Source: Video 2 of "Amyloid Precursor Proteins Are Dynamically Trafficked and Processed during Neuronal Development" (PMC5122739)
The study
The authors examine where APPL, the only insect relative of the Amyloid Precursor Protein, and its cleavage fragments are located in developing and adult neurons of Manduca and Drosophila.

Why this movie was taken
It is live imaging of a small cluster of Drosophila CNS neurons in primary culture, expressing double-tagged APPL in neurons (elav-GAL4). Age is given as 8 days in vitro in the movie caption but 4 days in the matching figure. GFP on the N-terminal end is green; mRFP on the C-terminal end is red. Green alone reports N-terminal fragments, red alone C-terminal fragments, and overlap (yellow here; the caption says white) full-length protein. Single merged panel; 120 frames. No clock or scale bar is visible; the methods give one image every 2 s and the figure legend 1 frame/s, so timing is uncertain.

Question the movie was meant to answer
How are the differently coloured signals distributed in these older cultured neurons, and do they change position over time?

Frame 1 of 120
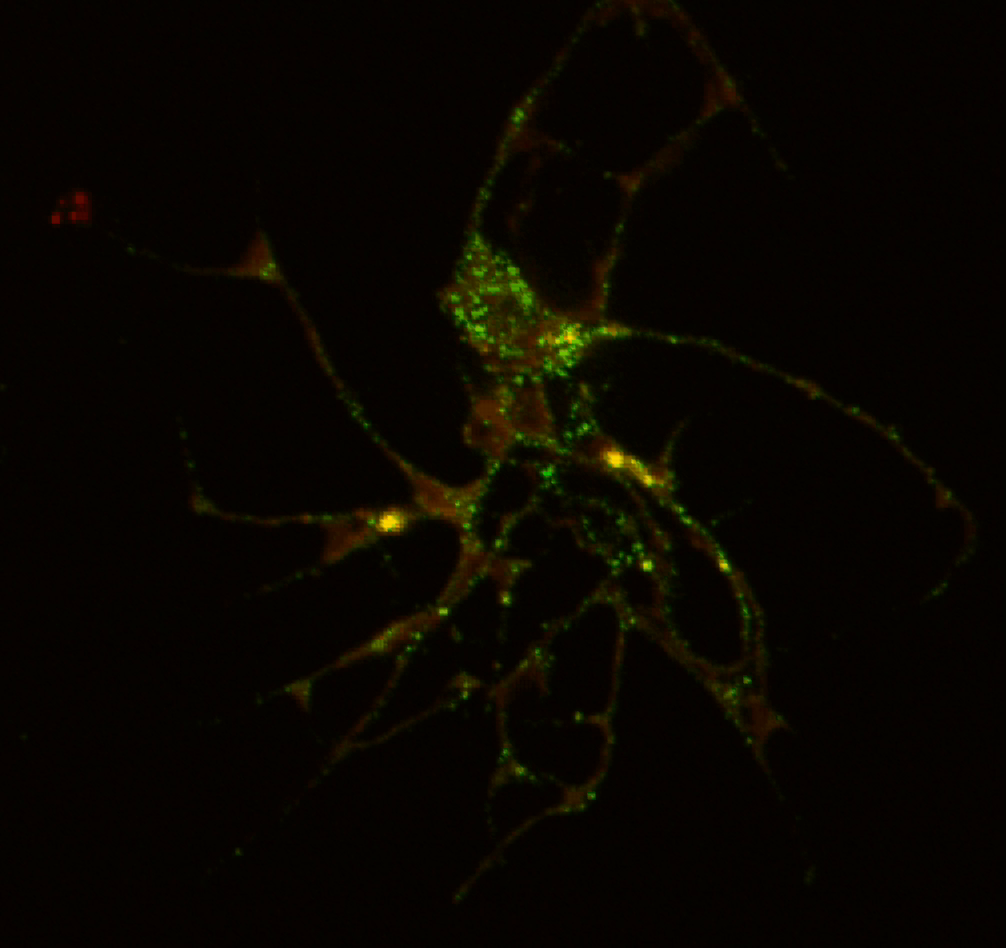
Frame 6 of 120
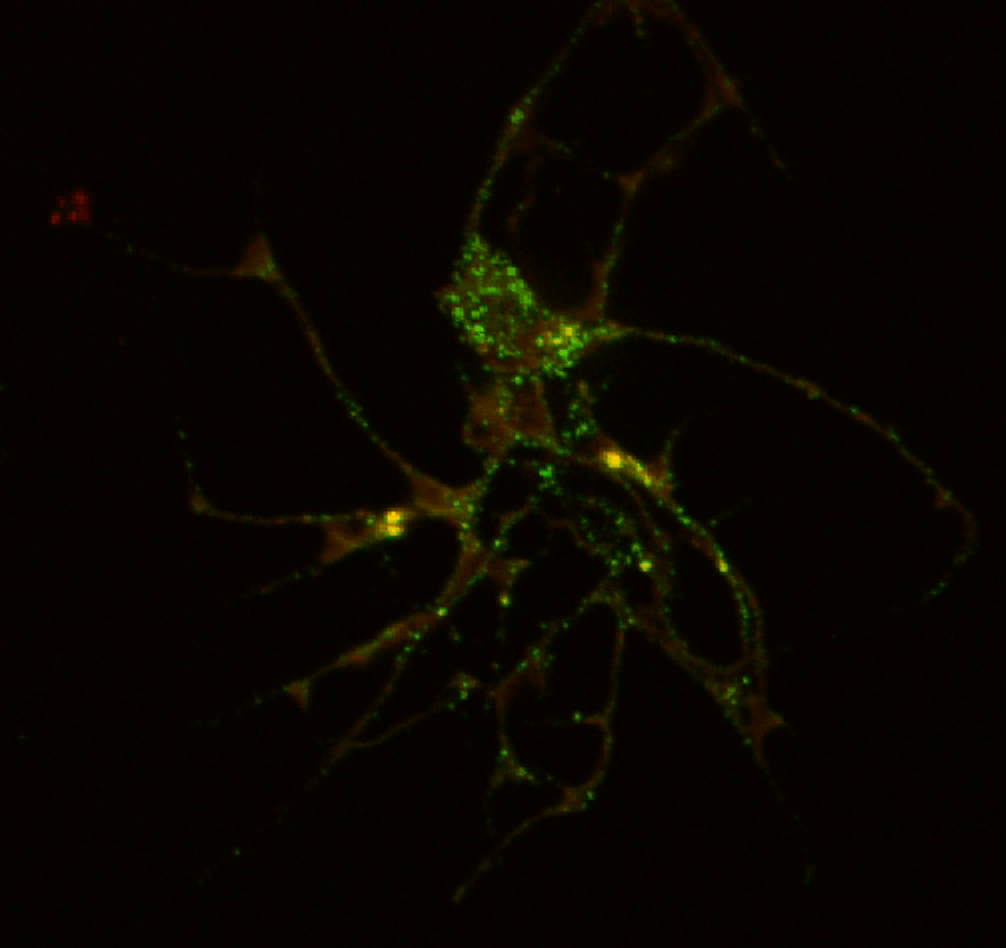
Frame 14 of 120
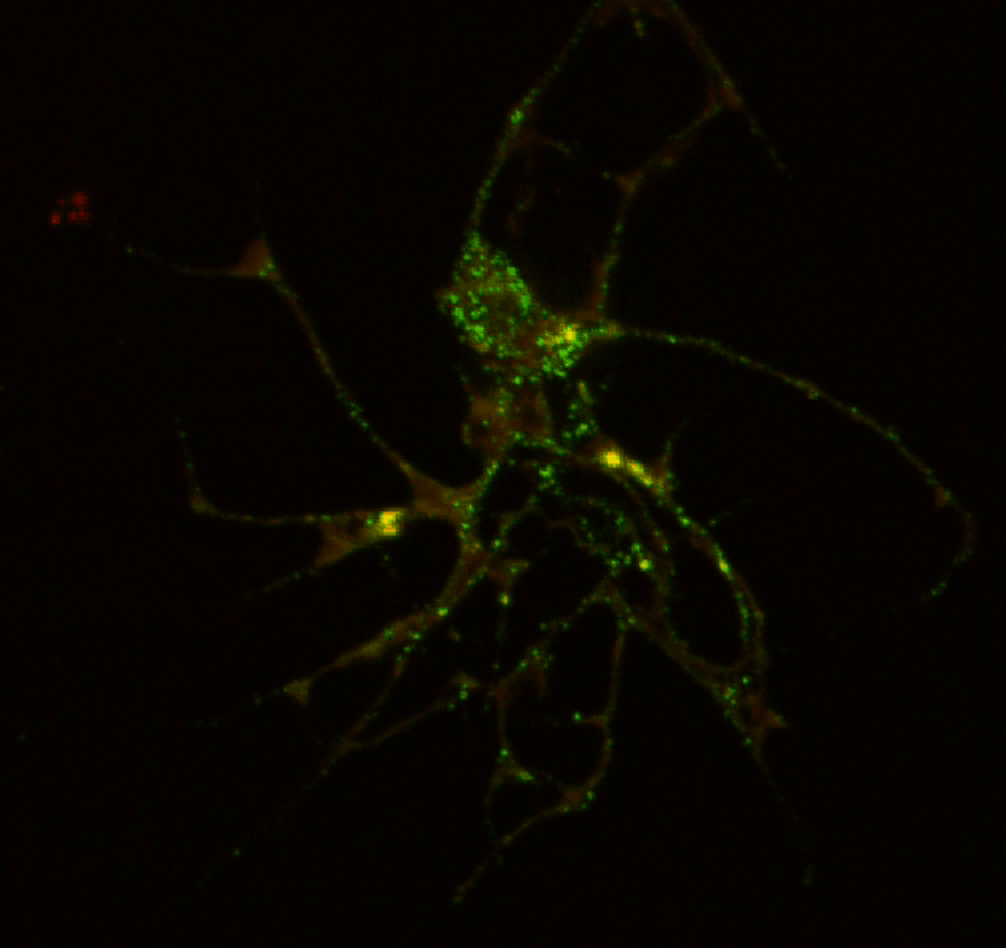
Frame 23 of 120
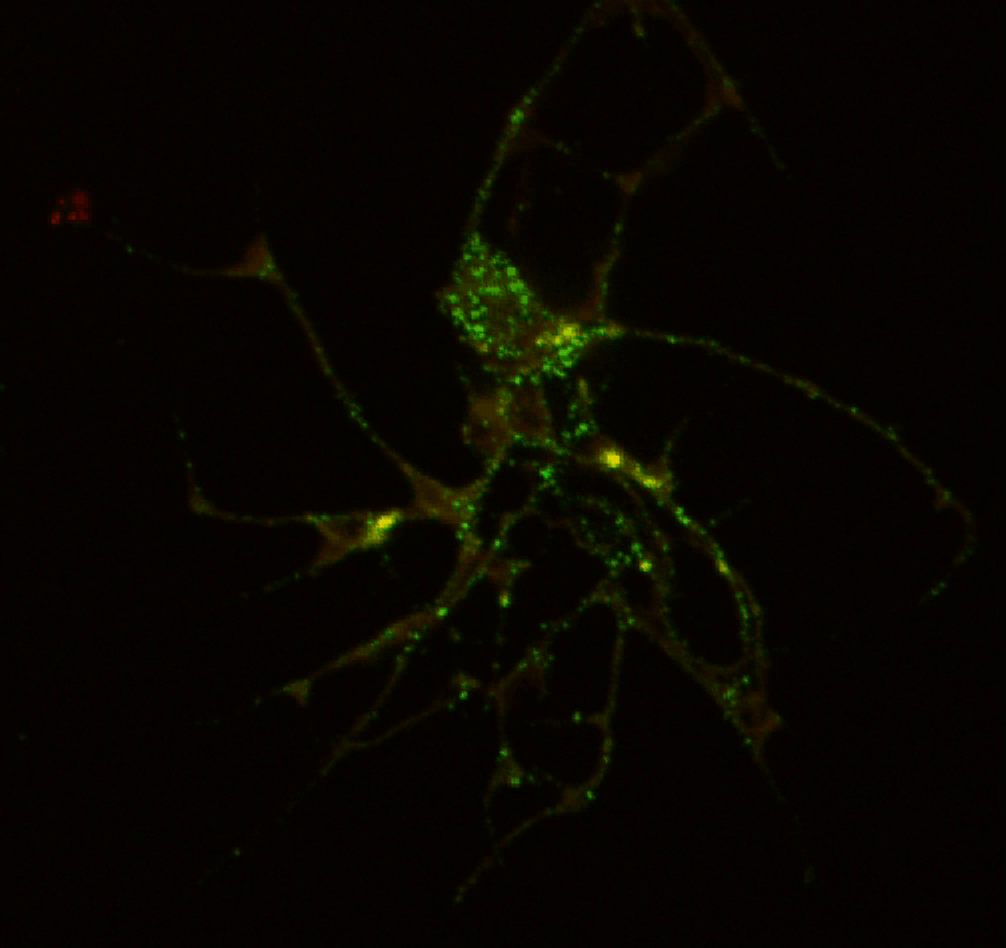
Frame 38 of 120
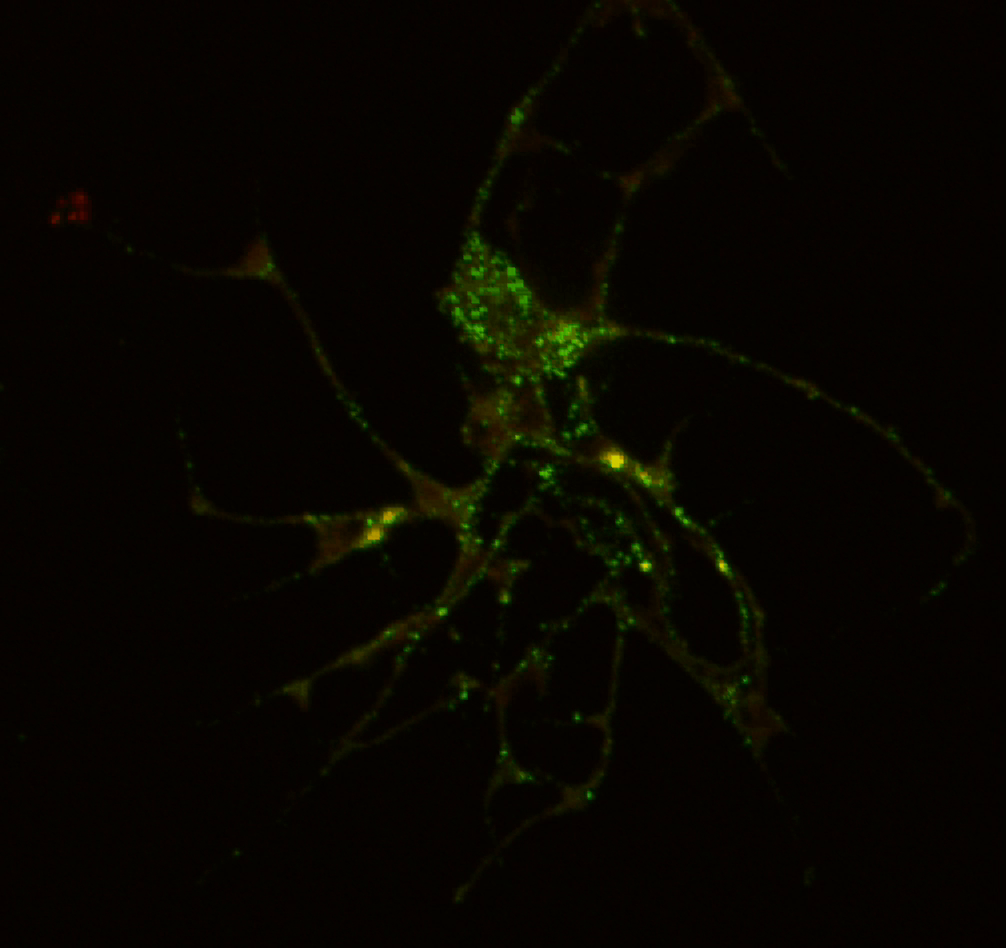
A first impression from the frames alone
MRFP-only granular cluster at or beyond a neurite tip, never discussed in the notes. Seen: a compact group of grains carries mRFP with no evident GFP from first frame to last. It lies in line with the thin distal process but separated from it by an unlabelled or very faint gap. It keeps its place and shape and dims along with the rest of the mRFP. Elsewhere mRFP-dominant signal is smooth, so granular mRFP-only material is exceptional here. Inference: it could be a growth-cone or terminal pool of C-terminal fragment, a detached terminal, a degradative compartment in which acid quenches GFP while mRFP survives, or autofluorescent debris. The first would be the clearest physical separation of the two APPL ends in the field.

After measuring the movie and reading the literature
Static red-only grains at a neurite's tip
In one cultured fly nerve-cell cluster, a motionless clump of red-only grains lies where a thin process ends, and it fades more slowly than most red-tagged protein nearby, so it cannot be taken as a store of the protein's tail fragment.

What this movie cannot decide comes first. No non-expressing culture, spectrum, pH test or organelle stain exists for this object, so its cause is untested, and it was seen once: one clump, on one neurite, in one of four movies.

The object itself is real. Beyond a triangular swelling, a thin process leads to five red grains carrying the C-terminal tag's colour and almost no green. 774 of 781 pixels have red above three times green, and no other pixel in the field with red above 10 does. The grains keep their places within about one pixel.

Two parts of the first description change. The gap is mostly a matter of contrast: averaging reveals a beaded green process running almost to the clump, and only the lower sectors of the clump's rim, where it arrives, are clearly green (3 of 12). Contact is likely; continuity is not shown. The dimming also differs. The clump keeps about 0.62 of its red, while none of 14, 16 or 13 red-rich patches, chosen on early, average or late frames of the same field, keeps 0.61. Against this, 5 of 80 tiles do, though material may have moved into them, the brightest matched bin nearly does (0.601 against 0.633), and the faint process beside the clump keeps 0.66-0.68. A local effect therefore remains possible.

A working pool of C-terminal fragment fits poorly: nothing is seen to move in or out, and the process is rich in the other end of the protein. A degradative or shed remnant, where red tag outlasts green, and autofluorescent debris are about equally likely. The first rests on a principle shown with another probe in PMC7723294; the second would fit the different fading.

Elsewhere the tip cluster is absent (0 of 3 movies). Red-only bodies occur in all three, but those in the day-1 movie mostly change position.

The paper prints this field mirrored as Fig 11B and its edge cuts the process before the clump. It reports red-only vesicles and distal C-terminal signal in retracting neurons (Fig 10D), not this clump; Supplementary Fig 2 shows cell bodies only. Shed neuronal debris in flies is known (PMC2724735), as is GFP loss in lysosomes (PMC10227080). What is left as new is a single ambiguous object, so interest is low. It argues for pH and autofluorescence controls before this one clump is read as C-terminal fragment.

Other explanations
(1) Autofluorescent debris, about 40%. For: only one in the field, fixed grains, different bleaching. Against: it does lose about 38% of its red, little or no green, and it sits at the process end. (2) C-terminal-fragment pool in a living terminal, about 12%. For: the paper reports C-terminal-only vesicles and distal C-terminal signal in retracting neurons (Fig 10D). Against: no grain moves, no bead is seen entering or leaving, the process is green-dominant, bleaching is slower. (3) Other or unresolved, including a cell or phagocyte without visible outline, about 5%. (4) Codec artefact, below 5%: compression leaves block edges and residual green but would not hold one bright red pattern for 120 frames. (5) Uneven illumination explains only the fading, not the object: radial r=-0.02, but the adjacent process also keeps 0.66-0.68, so not excluded.

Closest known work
Nearest: PMC5122739 (source, opened): same construct and cell cluster, C-terminal-only vesicles that move and diffuse distal signal; left over is one static clump outside the printed crop. PMC7723294 (passages opened): double-tagged APPL with ends that separate (tag colours reversed), and a separate pH-sensitive green/red probe whose red-only compartments are acidic or degradative; adult brain, not neurite tips in culture. PMC2724735 (passages opened): motor terminals shed presynaptic debris; different neuron and marker. PMC10227080 (passage opened): GFP quickly quenched in acidic lysosomes, axon debris in glia. PMC4237969: search abstract only. None of these describes this object.

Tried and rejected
Duplicate frames: none. Choice of frames as cause of the fading difference: rejected, three selections agree. Low signal: faint red pixels elsewhere keep 0.40-0.53. Radial illumination: r=-0.02. Green inside the cluster as real GFP: unreadable because of block-shaped codec residue. S3 red-only patches as bleaching control: too small and inconsistent, 0.31-1.50. Static-green patches as a control for movement: 11 measurements, 0.447-0.564, again below the cluster. Checks failed and were rerun.

